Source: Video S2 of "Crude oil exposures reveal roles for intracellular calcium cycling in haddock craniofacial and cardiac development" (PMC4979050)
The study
The authors expose haddock (Melanogrammus aeglefinus) embryos or larvae to low concentrations of dispersed, weathered Heidrun crude oil in flowing seawater. They then examine heart function, heart and head form, and gene expression.

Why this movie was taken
It belongs to the larval exposure, which began around hatching. Two live larvae, offspring of wild-caught broodstock, are shown one after the other: first an unexposed control, then a high-dose larva (nominally 600 µg oil/L). Both are 9 days post hatch (dph). Larvae were immobilised in 3% methylcellulose at 8 °C and filmed from the side by stereo microscope video. There is no fluorescent marker; contrast and colour are those of transmitted light and natural pigment. Printed labels give the treatment and age, and arrows mark the atrium and ventricle in each clip. Frame interval, playback speed and scale are not stated, and there is no clock or scale bar.

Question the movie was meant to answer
How do the atrium and ventricle beat in a control larva and in an oil-exposed larva of the same age?

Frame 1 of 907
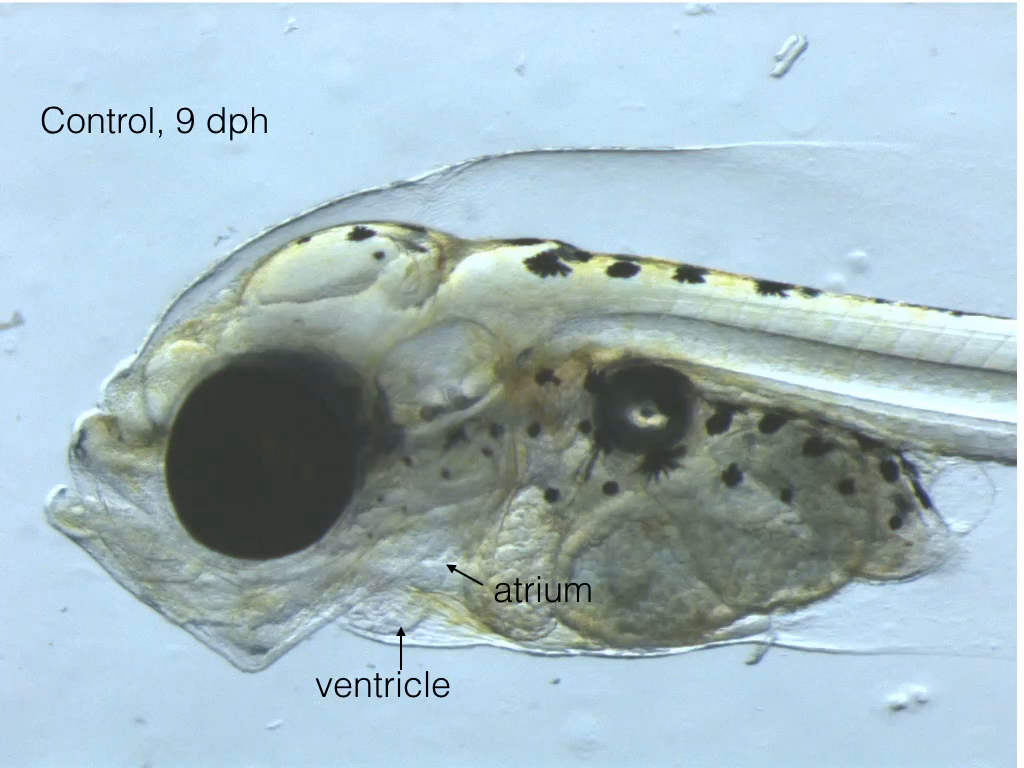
This is the heart of an unexposed haddock larva, a two-chambered pump tucked under the throat, behind the jaw and in front of what is probably the liver. Venous blood enters the thin-walled atrium, which fills the more muscular ventricle below it, and the ventricle drives blood forward to the gill arches and body. In fish generally, pacemaker cells at the venous inlet start each beat, and a delay at the atrioventricular junction makes the ventricle follow the atrium. Calcium entry and release trigger contraction, and potassium currents then repolarise the muscle so that it can relax and refill. In isolated tuna heart cells, crude oil disturbs both calcium cycling and the repolarising potassium current, so this comparison asks whether both chambers still beat in an exposed larva.

The control larva looks well developed: the lower jaw extends forward, the eye is fully pigmented, the gut is broad and looped with no obvious yolk left, and gas in the swim bladder makes it refract dark beneath the notochord. The heart lies close against the ventral body wall without an obvious fluid-swollen pericardium, so there is no sign of oedema. A single frame cannot show rate, rhythm or contraction strength.

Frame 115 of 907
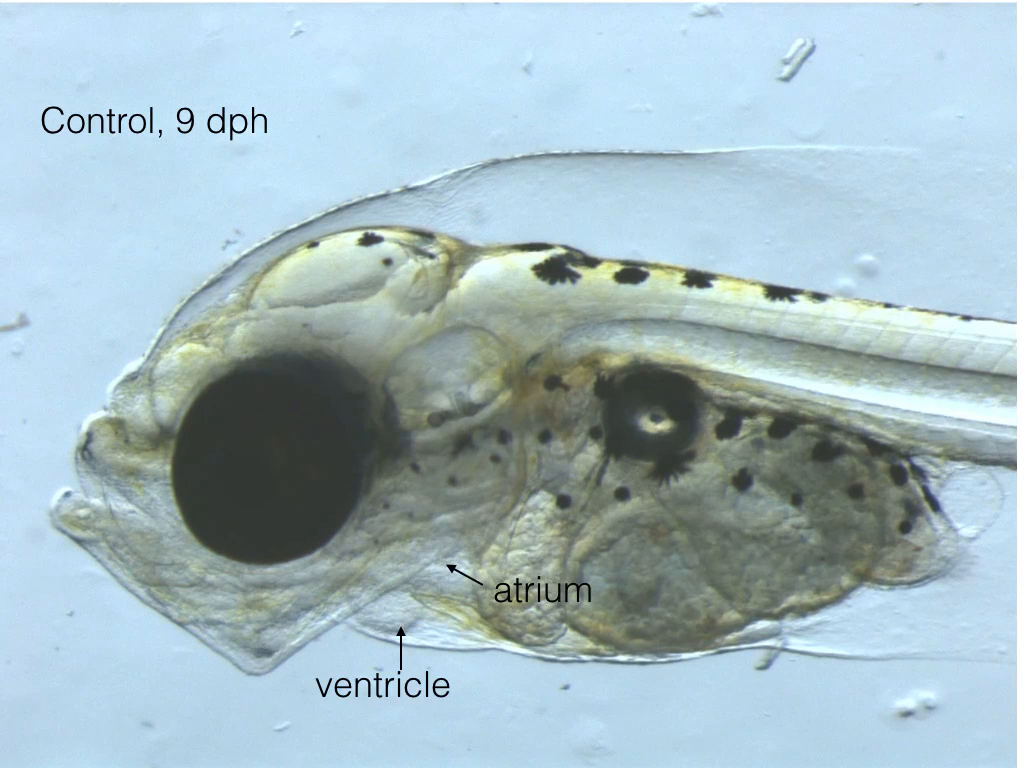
The control heart beats steadily: its ventricle contracts about six times between the opening frame and this one, roughly once every 20 frames. In each beat the ventricle's hind wall draws forward over about 8 to 12 frames, and the chamber becomes smaller and smooth. It then swings back to a broad, coarsely textured oval within one image update. Slow narrowing followed by abrupt enlargement fits ventricular emptying toward the gills, then rapid filling as the atrium above and behind it contracts. Here the ventricle is near full contraction, small and smooth against the ventral wall, while the atrium has refilled. In the opening frame it was broad, textured and relaxed. The frame interval is unstated, so this gives no beats per minute.

The rest of the larva is steady. Particles in the medium move tailward with it, so most of the shift belongs to the preparation or view and not to swimming. The gut shows no clear peristaltic wave, and the swim bladder and melanophores keep their form. The pericardial region remains compact, without obvious oedema.

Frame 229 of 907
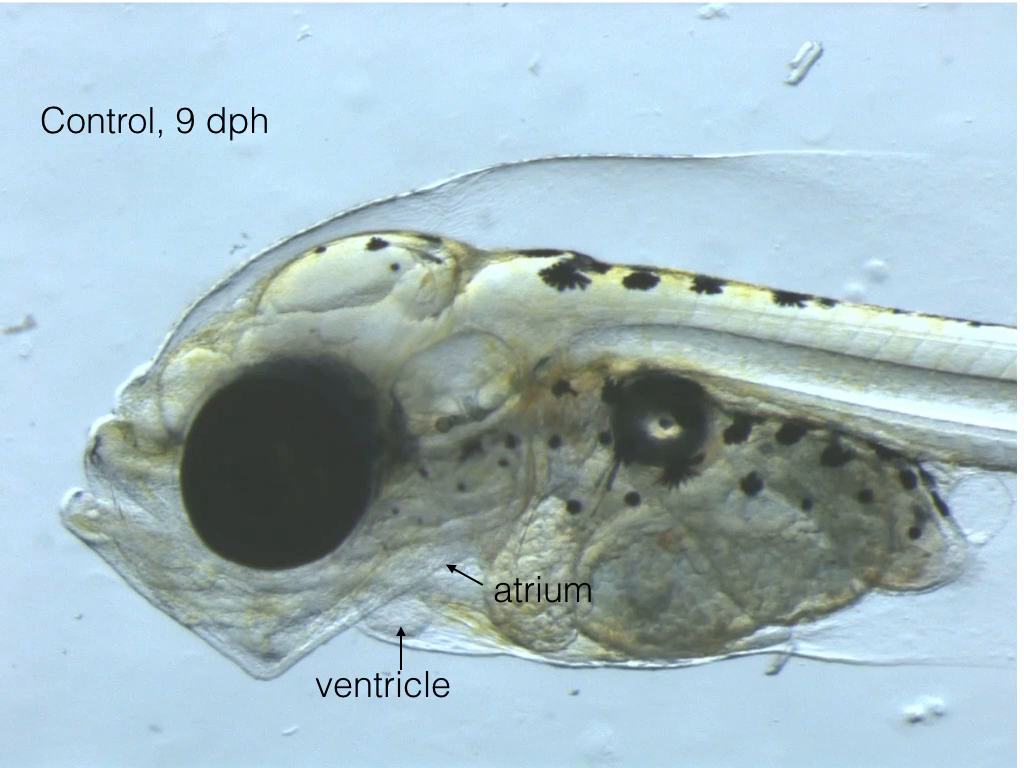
The control heart keeps its rhythm, with five or six more ventricular contractions at the same spacing of about 20 frames. Each time the ventricle is broad and textured the atrium is small, and as the ventricle draws in, the atrium swells behind it. The two chambers therefore alternate, one atrial cycle to one ventricular cycle, as expected when every impulse crosses the atrioventricular junction. At this frame the ventricle is partway through contraction: it was fully expanded shortly before, and its hind wall has already moved forward. The clearer outline than in the last view is an earlier phase of the same movement, not a lasting change in shape.

The steady rhythm and the ventricle's return to similar sizes suggest that filling and emptying are balanced in this larva, although flow itself is not visible. The gut folds keep their arrangement with no travelling constriction, the melanophores neither spread nor contract, and the pericardial region stays compact, so fluid is not visibly accumulating around the heart.

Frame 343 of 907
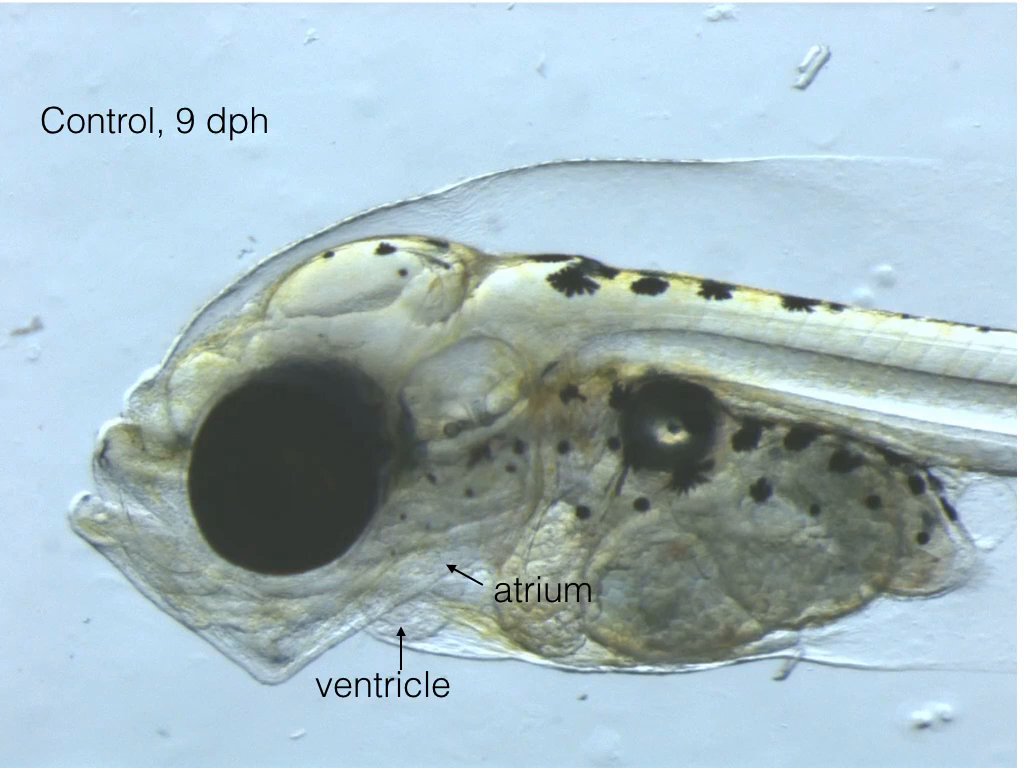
The control ventricle is relaxed and filled in this view, after six more regular contractions. It is at its broadest, with coarse, folded relief inside the outline, and the atrium behind it is small, having just emptied and begun to refill. The relief therefore marks an expanded ventricle: the same chamber became small and smooth a few frames earlier, then broadened abruptly as the atrium shrank. That abrupt broadening fits atrial contraction topping up the ventricle, the step that in fish contributes strongly to ventricular filling. Ventricular contraction follows within the same cycle, so both chambers run at one beat each per 20 frames. Images update only about every four frames, too coarsely to measure the atrioventricular delay well.

Nothing suggests that circulation is failing around the heart. The pericardial region remains compact, without visible fluid build-up. The gut folds keep their arrangement, with no travelling constriction, and the swim bladder holds its size, so the visible activity is local to the heart, apart from another small shift of the whole preparation.

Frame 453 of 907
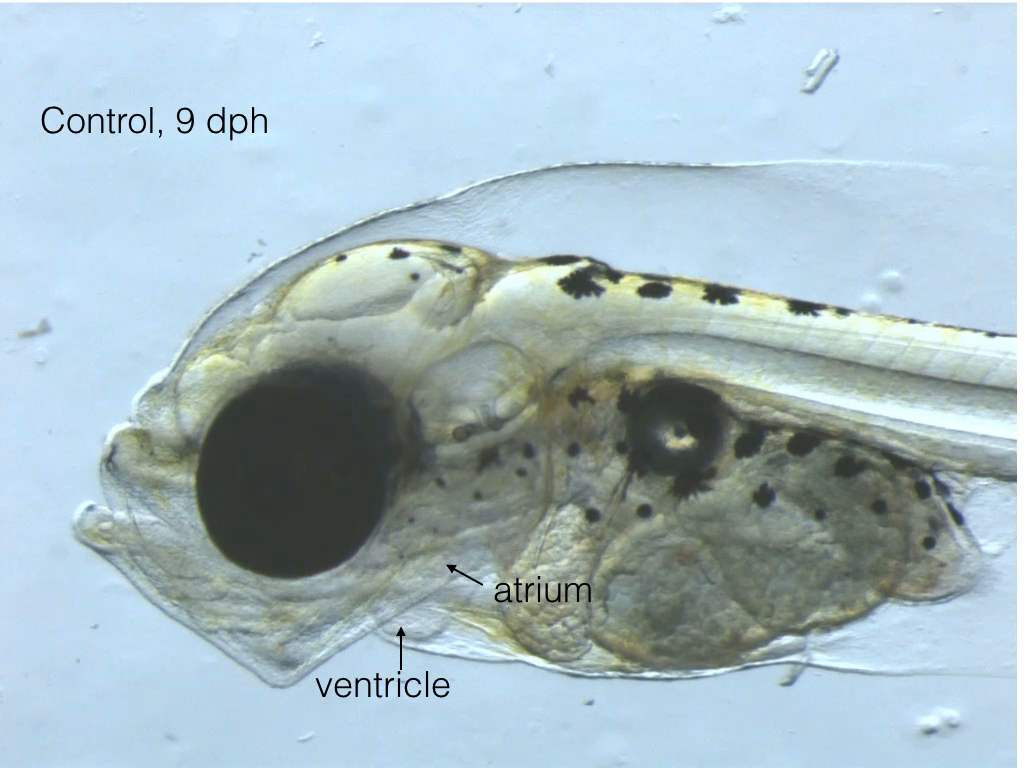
The control ventricle is contracting in this view: it is smaller and smoother, with its hind wall drawn forward, while the atrium has refilled behind it. About six more beats have passed, still close to 20 frames apart. Across the whole clip the ventricle contracts once per cycle with no skipped or doubled beat, and the atrial region changes at the same period. That is one-to-one conduction from atrium to ventricle, the normal pattern for a heart driven by a pacemaker at the venous inlet.

The larva also shifts posture slightly late in this interval. The tip of the lower jaw pushes forward a little and the snout tips ventrally over a few tens of frames, while trunk and gut briefly stop sharing the drift of the preparation. A small muscle movement could do this, though a slow settling of the body is not excluded. The heartbeat carries on through it. The pericardial region stays compact, and gut folds, swim bladder and melanophores keep their form.

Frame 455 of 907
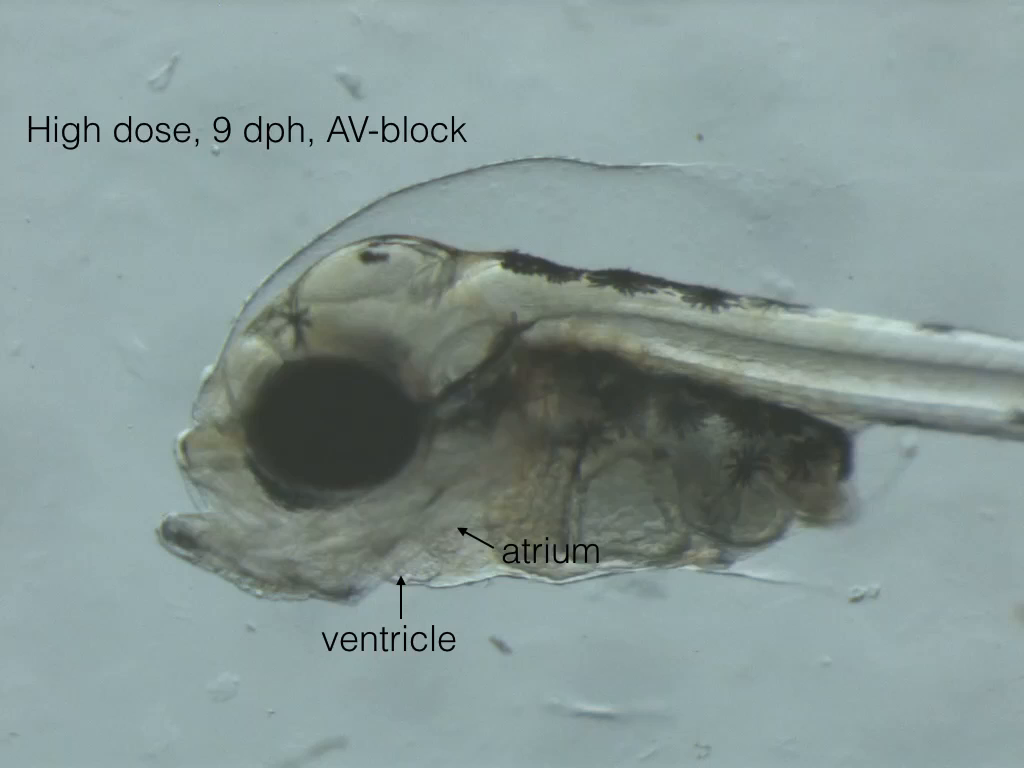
The animal is now a different haddock larva, exposed to the high oil dose, so the contrasts are between two individuals and not a change over time. The authors label its heart as having atrioventricular block: atrial excitation fails, sometimes or always, to trigger a ventricular beat. The mechanism is open. In isolated fish heart cells oil reduces the repolarising potassium current and calcium cycling (PMC5302885); a ventricle still refractory when the next impulse arrives could drop beats, as could failed conduction at the junction. But phenanthrene, one oil component, shortens the action potential in zebrafish ventricular cells (PMC7829948), so long refractoriness cannot be assumed. One view cannot show the rhythm. The ventricle is a broad oval against the body wall with the atrium above and behind it, and no large pericardial swelling surrounds them.

Beyond the heart, the gut is narrower, with slender loops, perhaps from less feeding or poorer growth. Melanophores over the gut are spread and branched, and no inflated swim bladder is visible, though pigment may hide it. The throat is shallower, which may reflect altered jaw cartilage or just mouth posture.

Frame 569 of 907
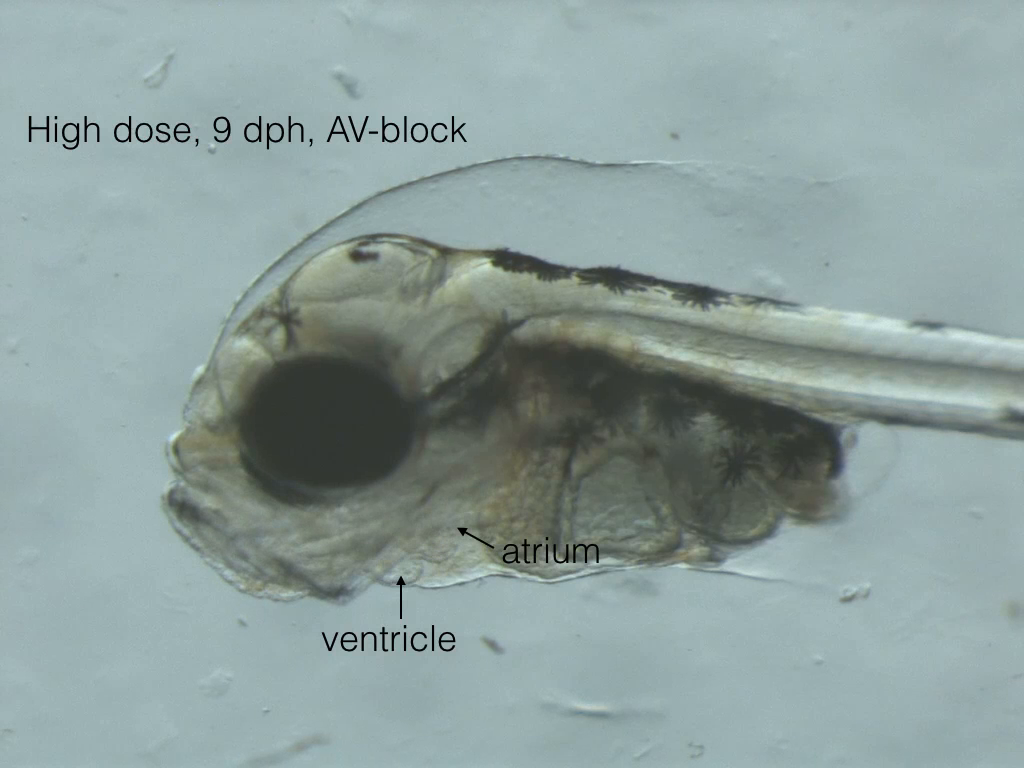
The exposed larva's atrium beats about twice for each beat of its ventricle. The atrium, outlined above and behind the ventricle, empties to a narrow slit about every 18 frames. The ventricle contracts fully only every 36 frames, three times before this view, and is contracting again now, small and rounded beneath a full atrium. After the first atrial beat the ventricle fills but does not contract; the second enlarges it further, and contraction follows. This is two-to-one block: alternate impulses fail to produce a ventricular contraction. The missed beats are electrical failures to excite the ventricle or failures of excitation to contract it; the movie cannot tell which.

The larva also closes its mouth. The lower jaw stays open for most of the interval, then swings up against the snout over about 25 frames while the trunk barely moves. That suggests contraction of the jaw-closing adductor muscles, driven in fish by trigeminal motor neurons. The throat deepens as it closes, so the shallow throat was at least partly mouth posture. The two-to-one rhythm continues through the closure. There is no gross pericardial swelling.

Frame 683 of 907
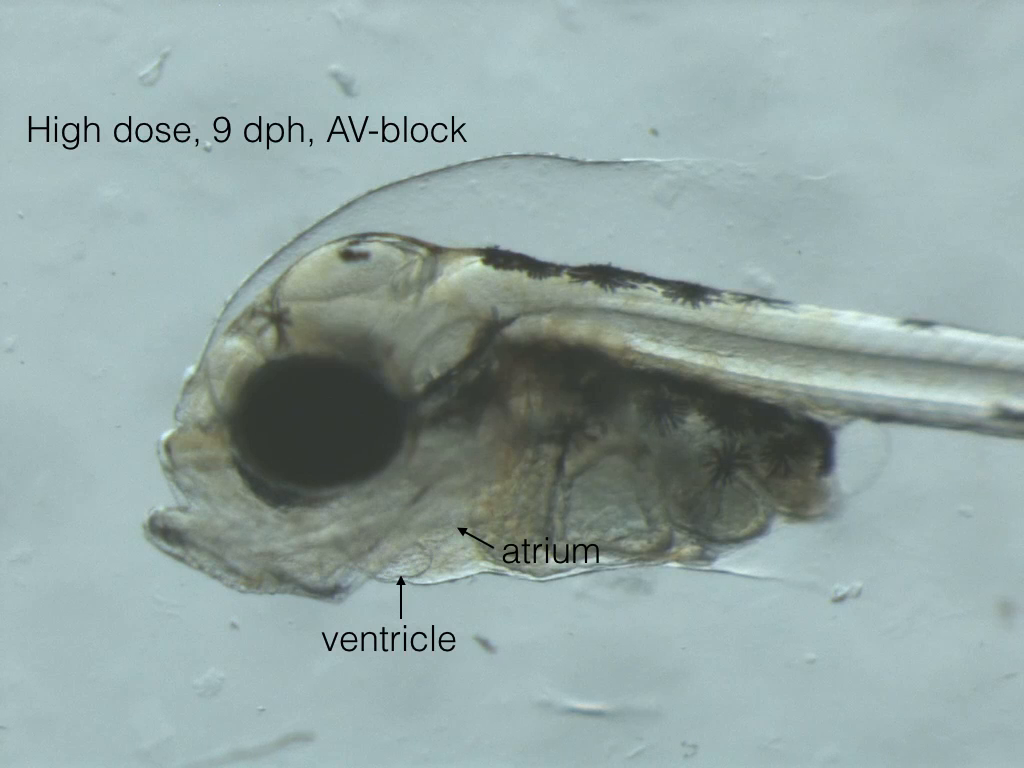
The exposed heart still drops ventricular beats, but not always. The ventricle contracts at the start of the interval, then after gaps of 36 and 36 frames, and then after only 20. The atrium keeps emptying about every 18 frames, so one atrial impulse that would otherwise have been missed has now got through. Ventricular contraction peaks a similar short time after an atrial beat whether the preceding gap was long or short. That fits an incomplete block with intermittently conducted impulses, and argues against a ventricle running on its own pacemaker. In this view the ventricle is broad and creased because it is filled and relaxed.

The jaw reopens soon after its closure, so the joint is not fixed. Partway through, it rises again to about two thirds of a closure and sinks back, and near its height the whole larva gives a brief jolt that shifts the trunk and blurs the gut. That is probably a muscle movement, such as a startle or struggle. The short ventricular gap comes soon afterward; one coincidence cannot link them. Still no gross pericardial swelling appears.

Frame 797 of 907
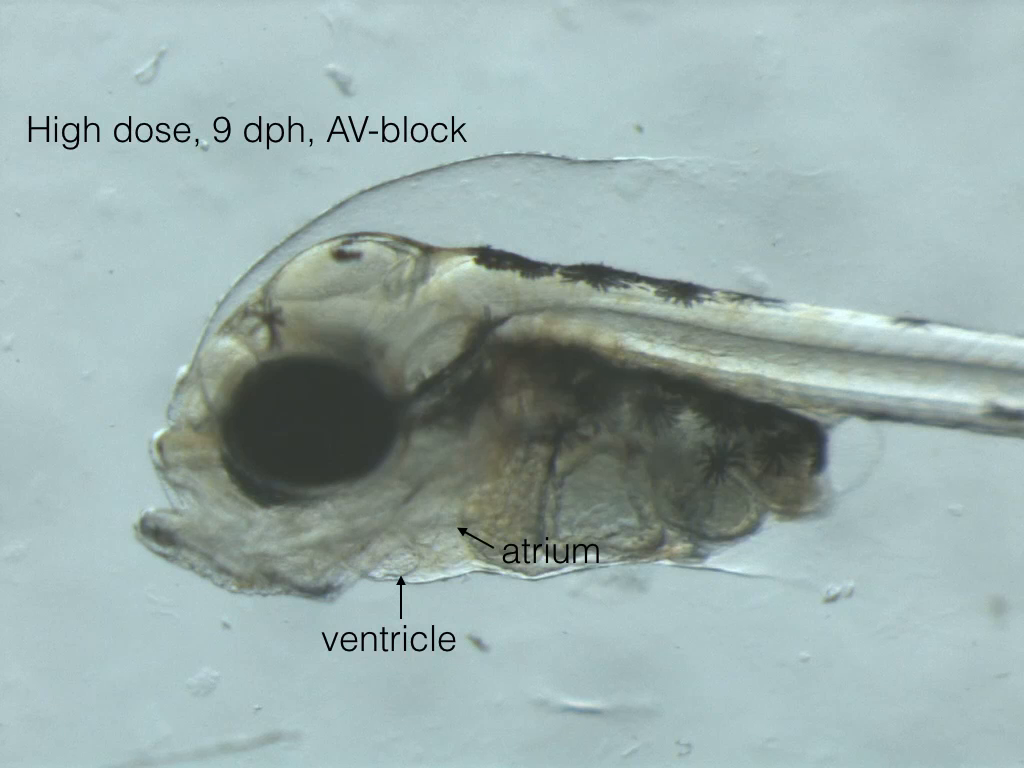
The exposed ventricle contracts four more times, after gaps of 36, 16, 36 and 36 frames, while the atrium continues about every 18 frames. One atrial impulse out of the usual alternation is therefore conducted, then two-to-one block resumes. When a beat is missed, the next atrial contraction pushes the relaxed ventricle's hind wall out beyond its usual filled position before it contracts. A ventricle holding blood from two atrial beats would look like this, so the blocked beats let it overfill. It empties clearly when it does contract, so its muscle can still shorten. In this view it has just begun to refill after a contraction.

The larva also closes its mouth again. The jaw rises almost against the snout, about as far as in the earlier full closure, stays up briefly and reopens well before this view. The return of the same movement strengthens the case for active adductor contraction, perhaps slow ventilation. The ventricular rhythm does not depend on it, since similar contractions occur with the jaw open. Most of the forward shift is shared with particles in the medium. No gross pericardial swelling appears.

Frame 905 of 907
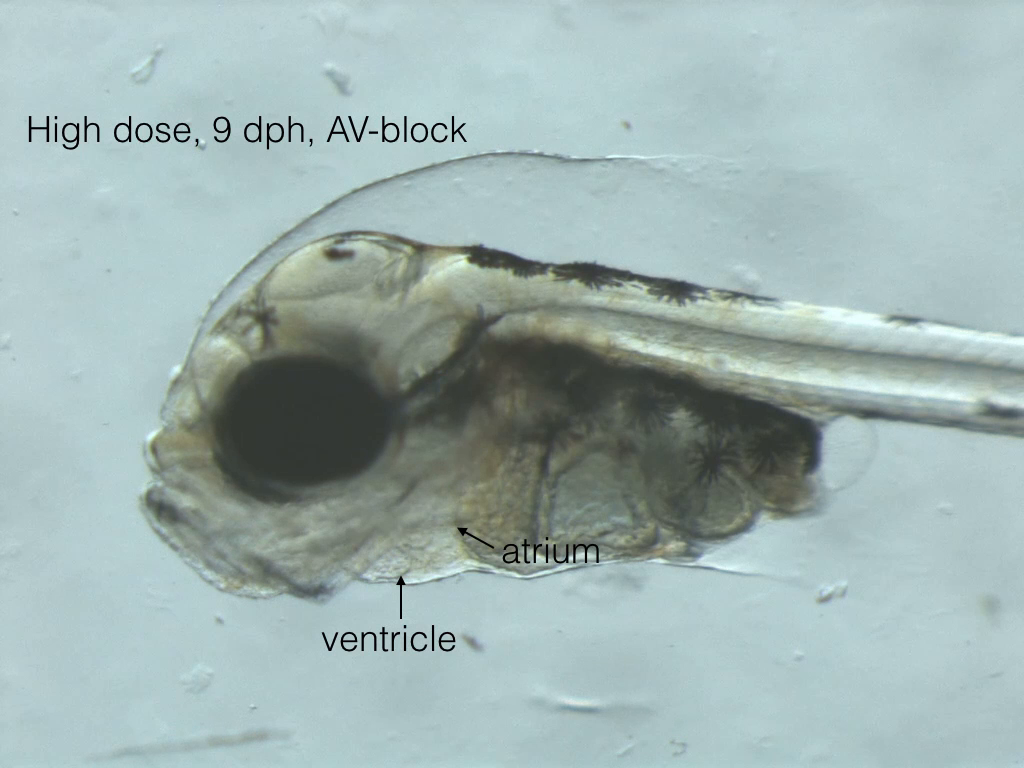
The exposed heart keeps its partial block to the end. The ventricle contracts after gaps of 20, 36 and 36 frames, so one beat is conducted in sequence and the next alternate atrial beats are missed. In this last view it is broad and textured because it has filled from two atrial contractions without contracting since, not because the jaw is moving. Over the clip the ventricle contracts fourteen times, spanning about 23 atrial cycles, and ten of those cycles lack a ventricular contraction. The atrium's steady beat shows that the pacemaker is working, so the fault lies between atrial activation and ventricular contraction.

The mouth closes nearly fully for the third time. The closures begin roughly 160 to 175 frames apart, which suggests slow ventilation or repeated gulping, though three are too few to establish a rhythm and restraint could provoke them. The pericardial region remains compact, so the conduction fault exists here without gross oedema around the heart. One larva cannot establish oil as its cause.

